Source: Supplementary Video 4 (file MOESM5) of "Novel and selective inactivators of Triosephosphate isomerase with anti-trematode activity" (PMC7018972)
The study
The authors screen small molecules against triosephosphate isomerase, a glycolytic enzyme, of the liver fluke Fasciola hepatica, and test selected compounds on flukes and on Schistosoma mansoni kept in culture.

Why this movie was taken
It is the control for a companion movie of newly excysted juveniles (NEJ) of F. hepatica given compound 187 at 5 µM. NEJ were hatched in vitro from metacercariae and kept at 37 °C, 5% CO2 in modified Basch's medium; according to the methods, control groups received 0.5% DMSO without compound. The caption gives 12 h, presumably the incubation time. Single panel, transmitted light microscopy (Olympus BX41), no fluorescent marker or stain described. The methods say each well was recorded for a minute to score motility; whether this clip is a whole recording or plays in real time is not stated. Magnification is not given for this movie, and there is no scale bar or clock in the frames supplied.

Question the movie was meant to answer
What are the movement and appearance of a juvenile fluke without compound at this time point?

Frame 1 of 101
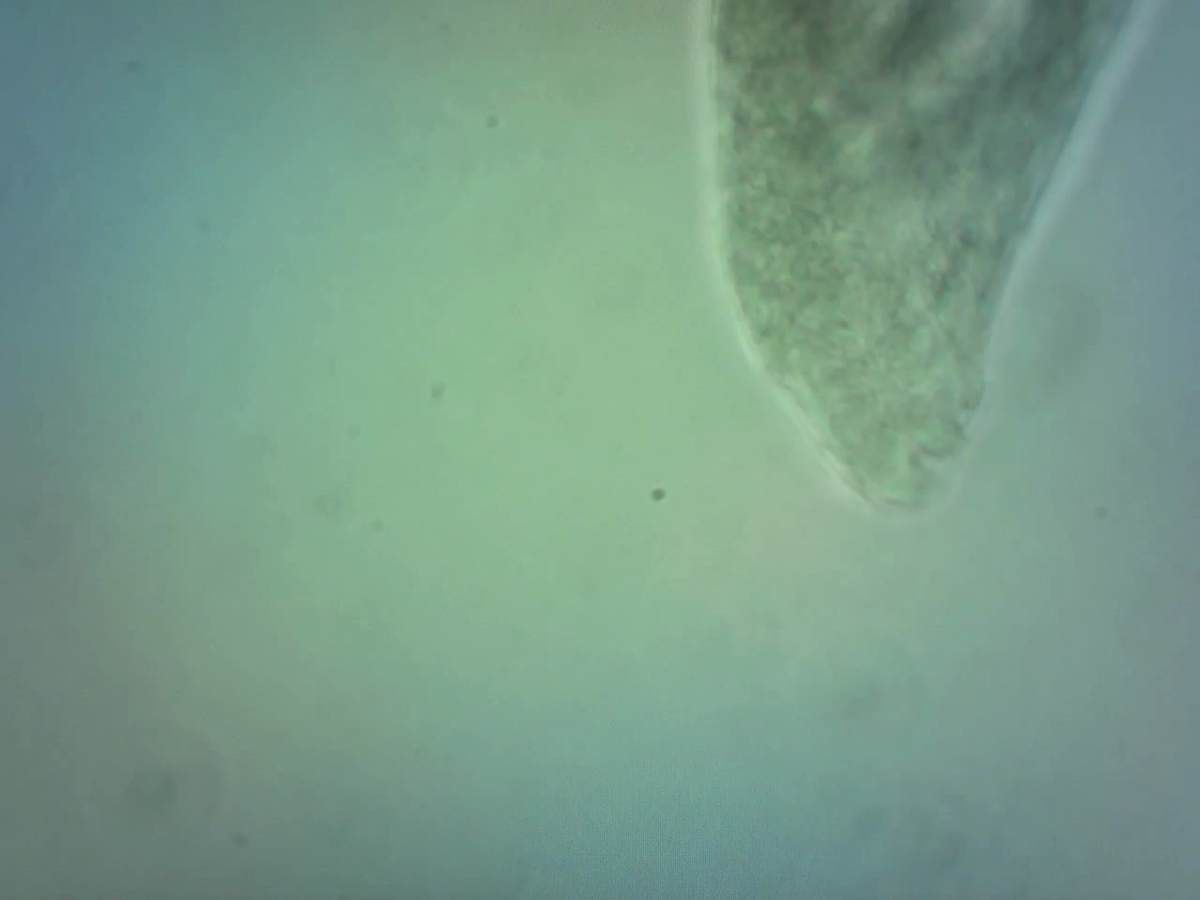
A newly excysted juvenile of *Fasciola hepatica* is the stage that leaves its cyst in the host gut and burrows through the intestinal wall toward the liver. In flukes generally, the body is covered by a tegument, a living syncytial layer whose cell bodies lie beneath circular, longitudinal and diagonal muscle. With no rigid skeleton, the worm moves by setting these muscles against its own deformable tissue: circular fibres narrow and lengthen it, longitudinal fibres shorten and widen it, and two suckers give grip. Contraction uses ATP. Early juveniles run on stored glycogen with largely aerobic metabolism, and those stores are estimated to run down within about 12 h of infection [PMC5880117]. Triosephosphate isomerase sits in glycolysis, so motility is a reasonable, though indirect, readout of a compound aimed at it. This untreated worm sets the baseline after about 12 h in culture with solvent.

Only one tapering end of the juvenile is in view. The body wall is drawn to a narrow tip with a small infolding beside it, so this is probably the head end with the oral sucker squeezed and folded, although no sucker ring is distinct. The tegument follows a continuous outline without blebs or peeling, and the tissue inside is densely granular, consistent with an intact worm. A single frame cannot show whether its muscles are working.

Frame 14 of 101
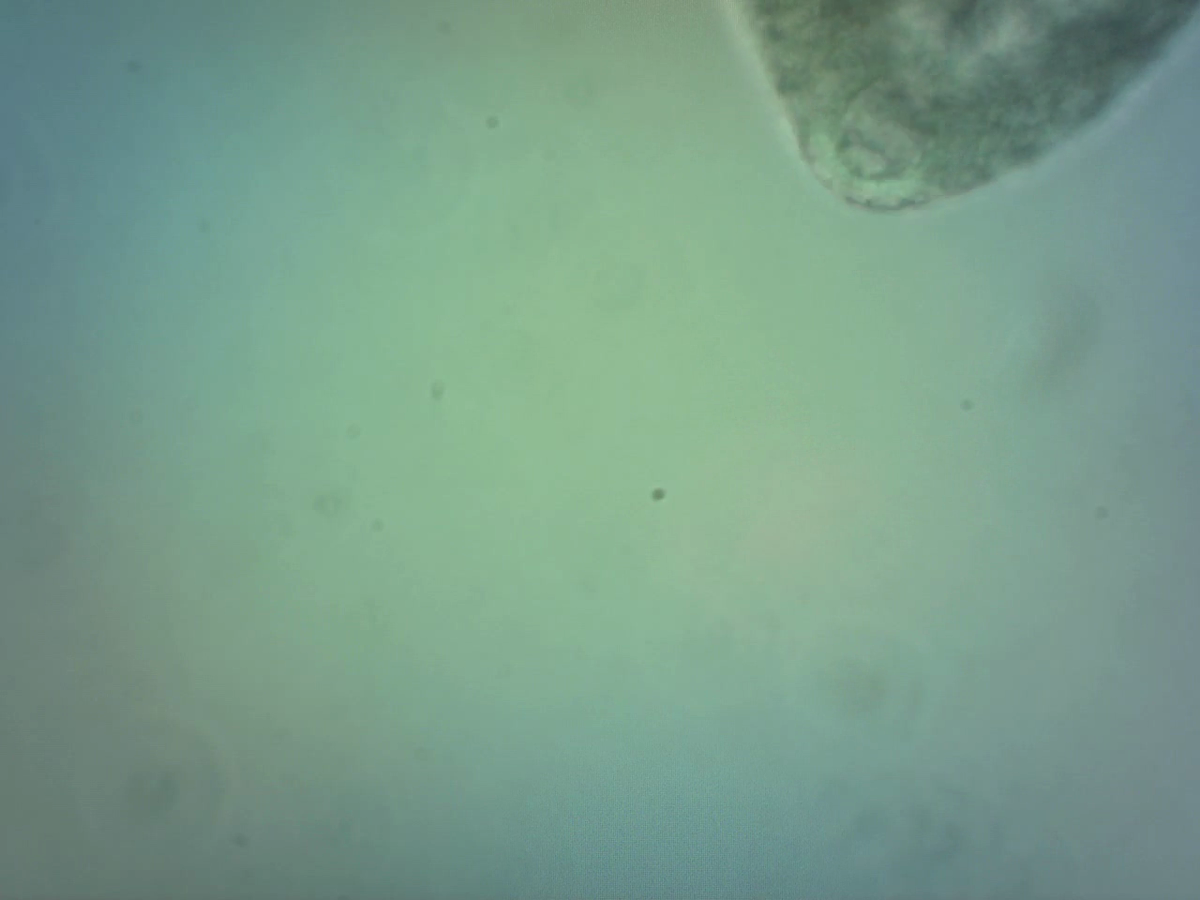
The juvenile is actively probing with its front end and then withdrawing it, so its body-wall muscle and the nerves that coordinate it are working. A rounded oral sucker comes into clear view just behind the tip, which confirms that this is the anterior end.

The extended tip rounds off and swings to one flank and back by about half the head's width, probably as longitudinal fibres on the two sides shorten in turn. The forebody then shortens and swells into a broad bulb as it pulls back, with the specks around it staying put, so the worm itself is moving. Longitudinal fibres probably contract while circular fibres relax, and the tissue, nearly constant in volume, is pushed sideways. The retracted end then holds almost in place before its tip narrows again, perhaps the start of another extension. The sucker's outline also changes, through its own muscle or by tilting.

In the host, such extend-and-retract cycles help a juvenile push through tissue, with the two suckers gripping and releasing in turn [PMC11938319]; net travel here is unclear. The visible tegument stays continuous throughout.

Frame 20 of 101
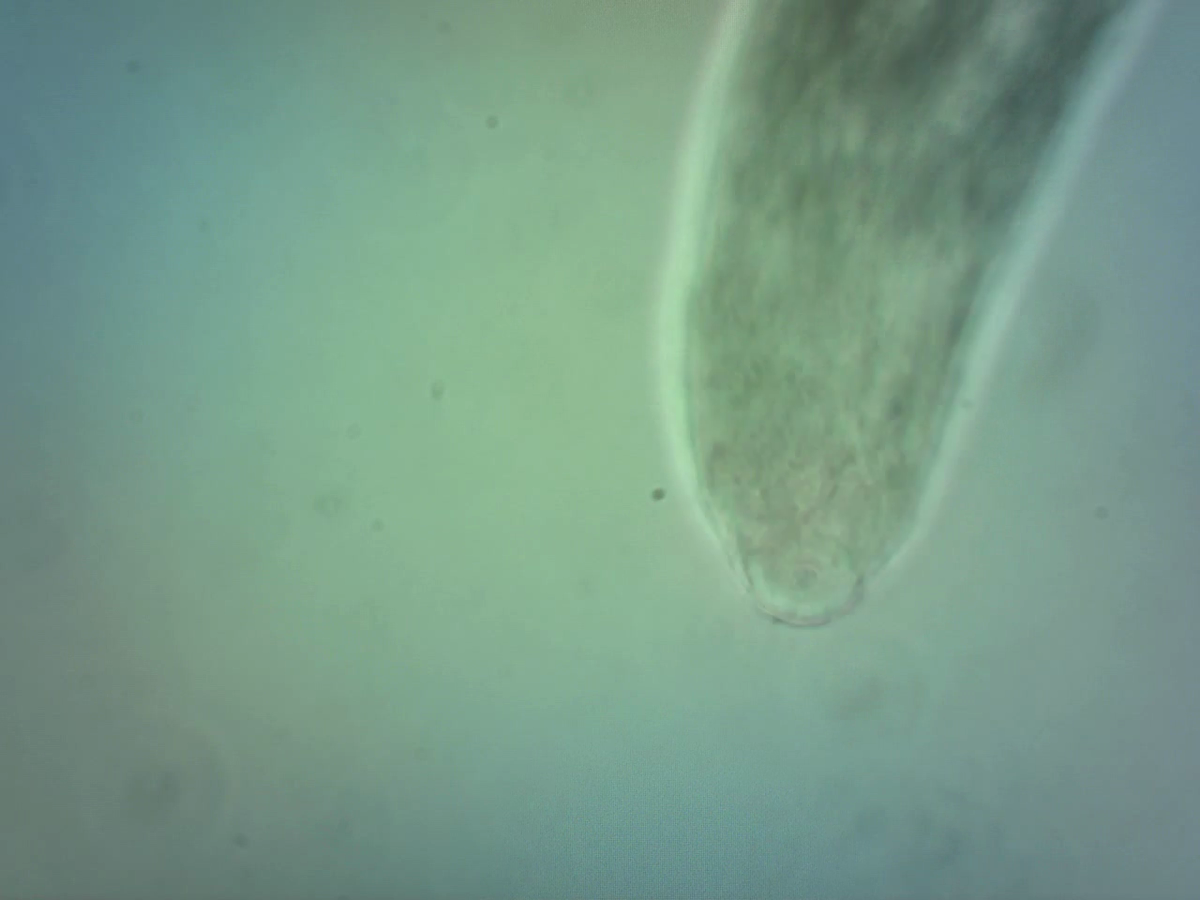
The juvenile now makes the extension half of its cycle, so the narrowing tip noted earlier was indeed the start of a new reach. The head holds nearly still at first while its end draws into a small knob. The forebody then pushes out at increasing pace, roughly tripling the length in view, while the stationary specks show that the worm itself is moving.

The region behind the tip becomes clearly slimmer, and its tissue changes from mottled to streaked along the body axis. Circular muscle is probably squeezing the forebody while longitudinal fibres relax, driving the nearly incompressible tissue forward. Some advance may also come from the hidden hind body, perhaps anchored by the ventral sucker.

The head leans to one side, then straightens, suggesting uneven longitudinal tone between the flanks. The oral sucker blurs as the head shifts in depth, which also produces the bright margin; this is not tegument swelling. The outline remains unbroken.

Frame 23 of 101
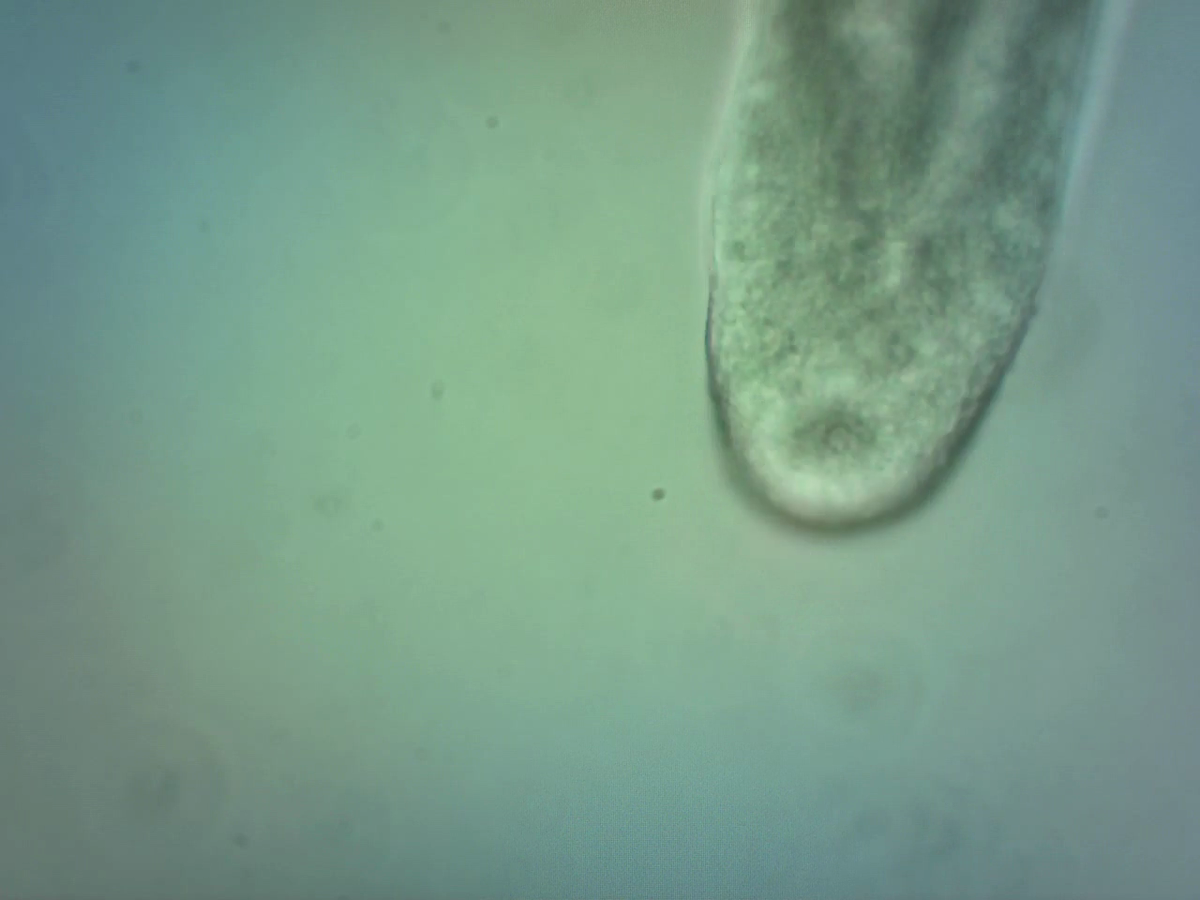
The juvenile has ended its reach and begun to withdraw, turning its oral sucker into view as it does so. The narrow tip becomes a broad, blunt dome and the head pulls back in two steps, the second about three times the first. Longitudinal muscle is probably shortening the forebody while circular fibres around the tip relax, so the displaced tissue fills out the head. The tissue regains its granular look, as expected on shortening, but the head has also changed depth, so focus contributes.

A dark pit, first faint near the tip, ends up round and set back from it. This is probably the mouth within the oral sucker, exposed as the head tilts, perhaps with the sucker's own muscle opening the cup. Nothing shows it gripping a surface. The fine roughness along the flanks may be tegumental spines, which juveniles carry in rings behind the spine-free oral sucker [PMC11938319], and the outline stays continuous despite the rapid reshaping.

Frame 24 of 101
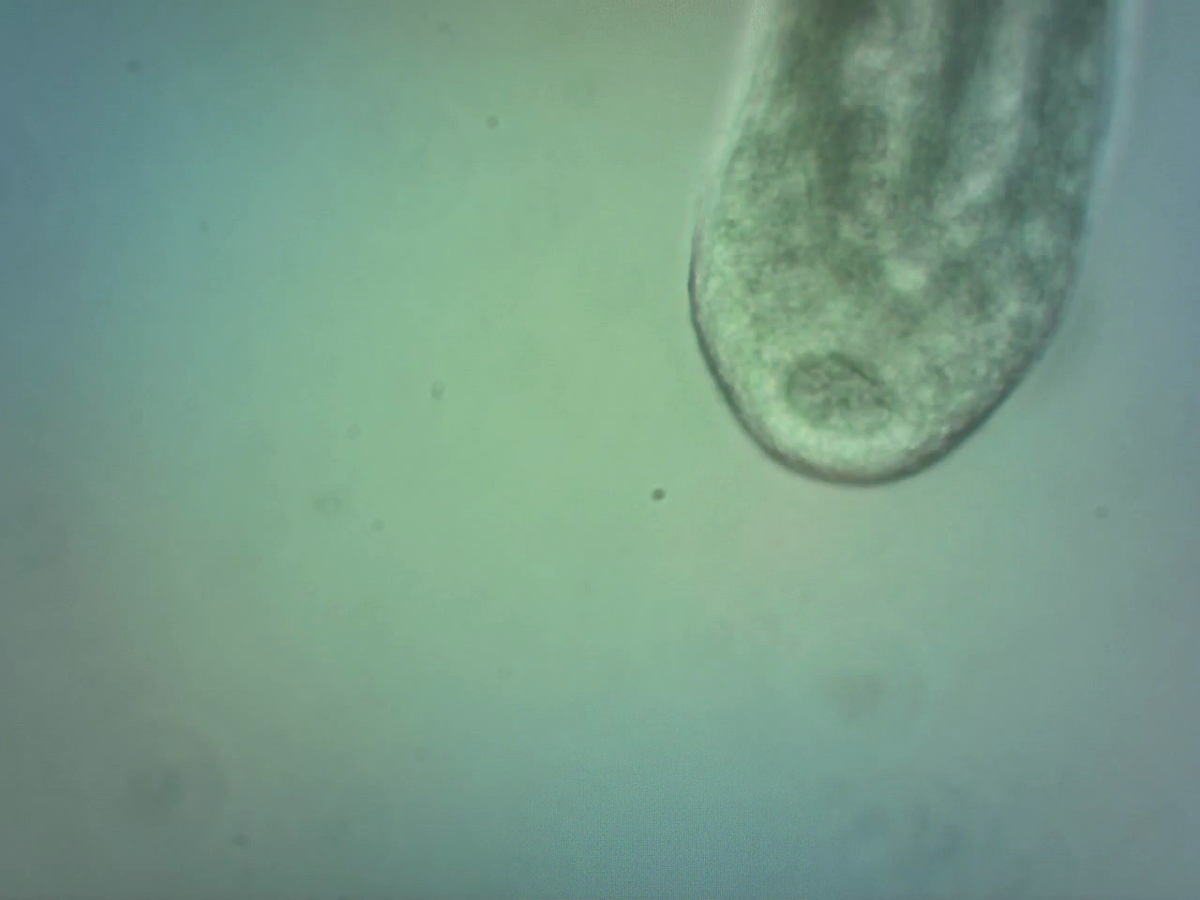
The juvenile keeps withdrawing its head, and the forebody widens as it shortens. Both flanks bulge outward behind the oral sucker while the tip moves back past the stationary specks. This fits continued longitudinal contraction, with circular fibres yielding and the nearly incompressible tissue displaced sideways.

The oral sucker rides back with the tip at about the same distance from it, so the head end is probably being drawn in as a unit, with little further tilt. The earlier diffuse pit is now a sharply rimmed oval, which supports its being the sucker's opening. It looks somewhat wider, perhaps because the sucker's muscle is relaxing its rim, but the head has also come into better focus.

Lengthwise pale and dark bands stand out further back; they may be the paired gut caeca and neighbouring tissue, though this view cannot settle it. The tegument stays smooth and continuous over the widened head.

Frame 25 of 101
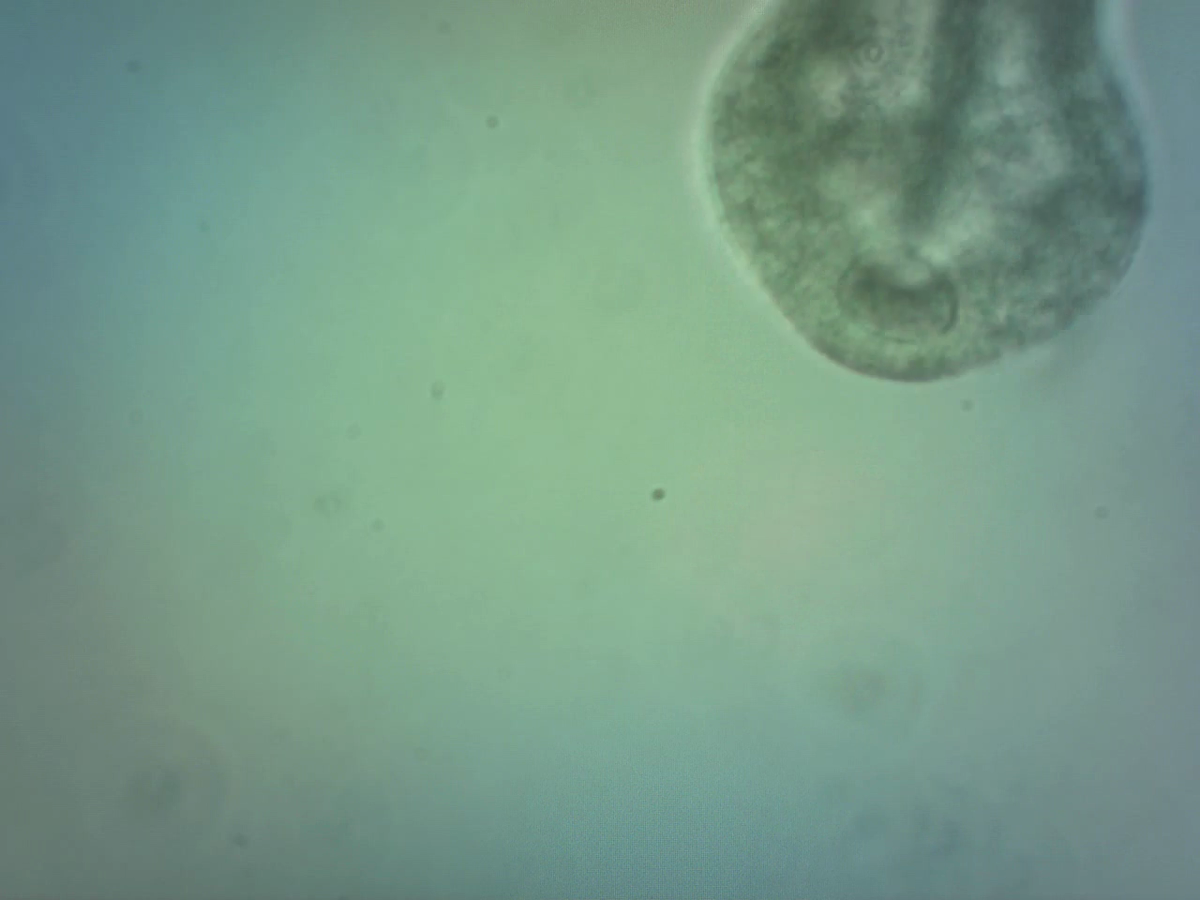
The juvenile continues withdrawing, and its forebody gathers into a bulb. The tip moves farther back past the stationary specks while the flanks bulge outward, with a narrower neck now visible behind them. Longitudinal muscle is probably still shortening the head region while its circular fibres give way; circular tone may hold the neck narrower, so the displaced tissue collects in front of it. The head also shifts and flattens along one flank, suggesting that the two sides shorten unequally.

The oral sucker again travels with the tip and now looks like a rounded cup with a curved wall, so the oval I called its opening may have been the wider sucker cavity. Its changed appearance could reflect sucker muscle or simply tilt and focus.

Pale bands on either side of a dark midline converge behind the sucker, making the forked gut a somewhat better guess. The tegument folds slightly but shows no break.

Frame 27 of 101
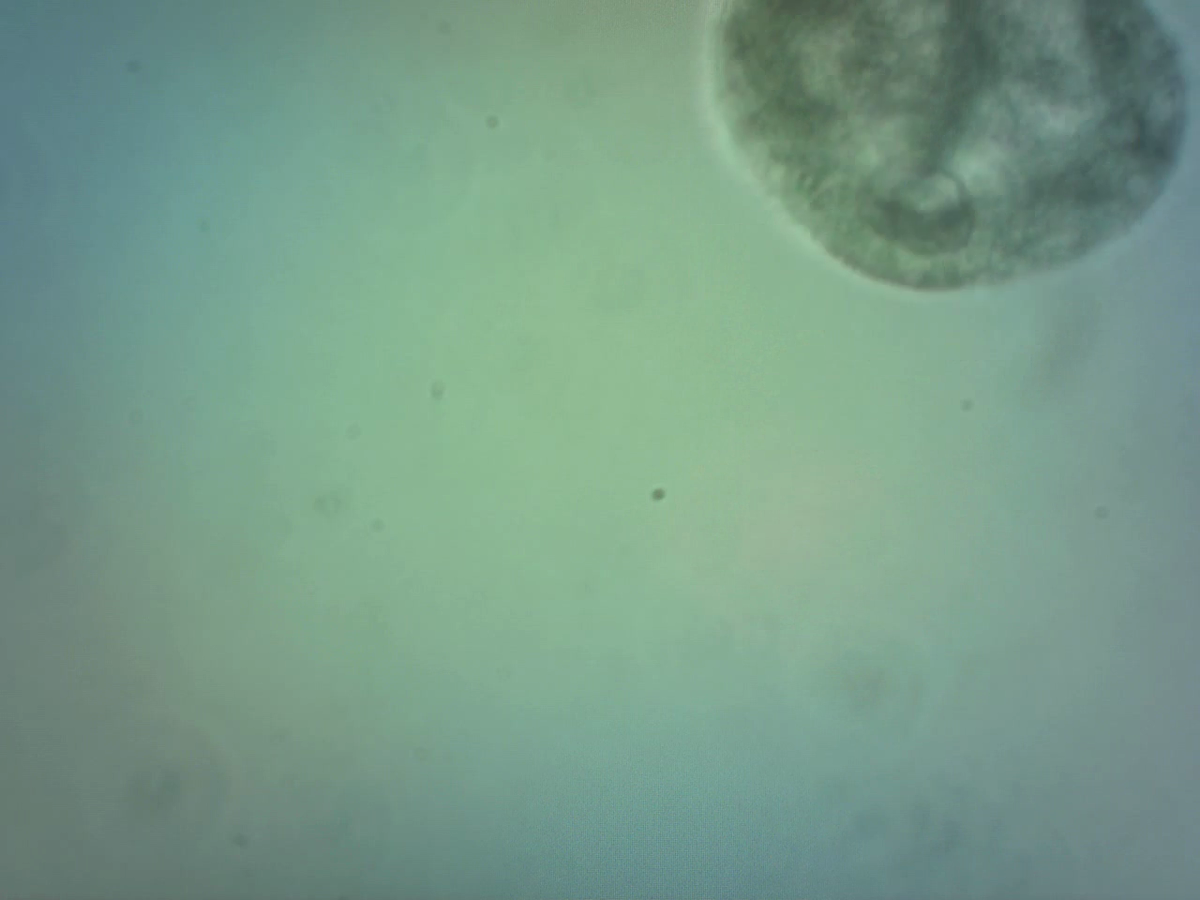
The juvenile pulls its head farther back, and now the bulb travels mostly as a unit. The tip, the oral sucker and the end of the dark midline all move back by similar amounts past the stationary specks, while the head widens only a little. Most of the new shortening is therefore probably in the neck or the body hidden behind it, where longitudinal muscle would draw in a forebody that is already contracted. The neck itself has left view, so this cannot be checked. The extra width appears on one flank while the other barely shifts, which again suggests unequal muscle tone between the sides or a slight turn of the head.

The oral sucker looks narrower and more crescent-shaped, with a pale, thin-rimmed circle behind it. That circle could be the muscular pharynx, which follows the oral sucker in this species, or the sucker's rear lip seen at a new tilt. The tegument's outline remains unbroken.

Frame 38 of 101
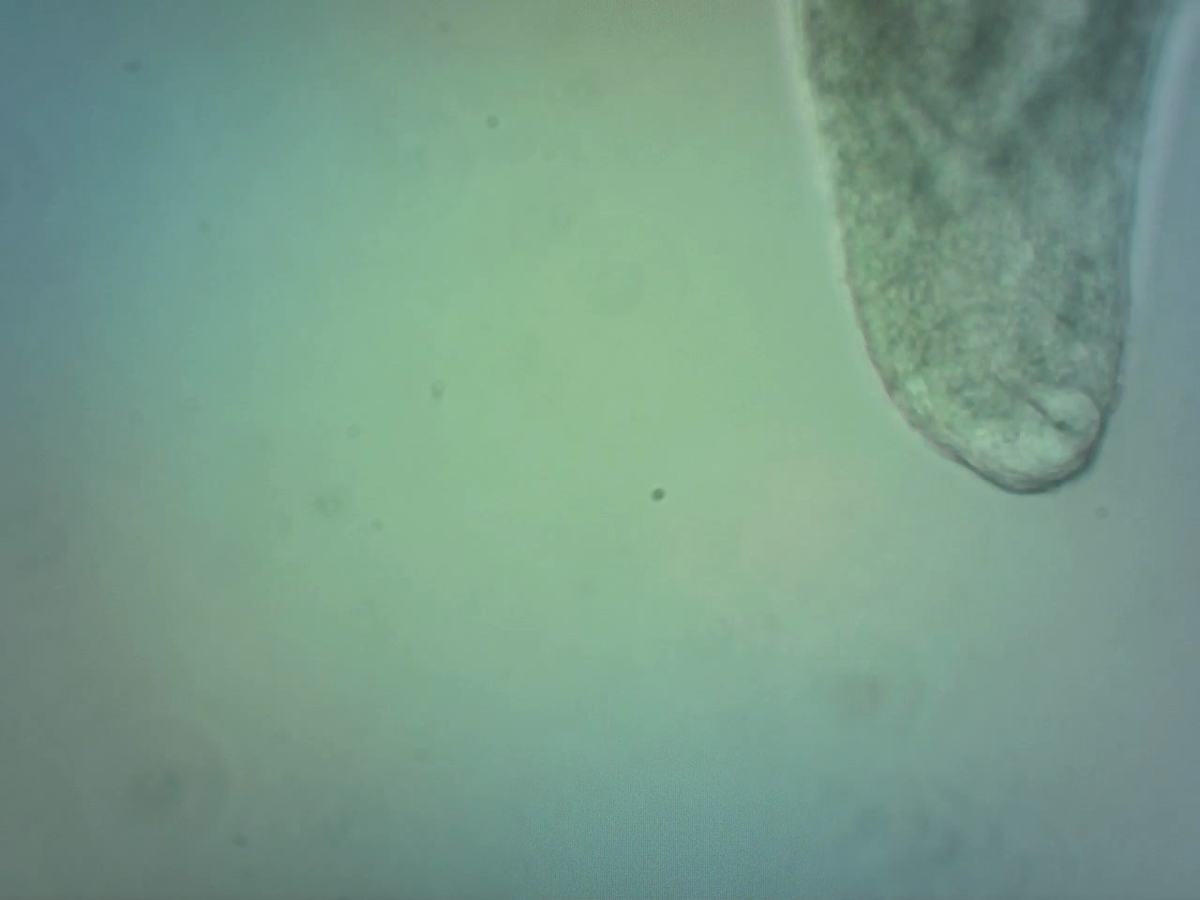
The juvenile completes its withdrawal and then launches a second extension, so its neuromuscular system is repeating the reach-and-withdraw cycle. The head first pulls back farther, then almost holds position while its tip tightens into a small knob around the oral sucker. The forebody then pushes out past the stationary specks in steps that grow until the last, which is short and turns the tip toward one flank. Its broad shoulders become a tapering column.

The same sequence preceded the earlier reach, suggesting that circular muscle contracts at the tip first and narrowing then spreads backward as longitudinal fibres relax. The hidden body could also be pushing the head forward.

The oral sucker now reads as a pale cup at the tip with a small central opening, probably the mouth. By the end it lies toward one flank, with an oblique crease beside it; the head has probably turned, or the sucker's own muscle has folded its rim. The tegument's outline remains unbroken through this second reshaping.

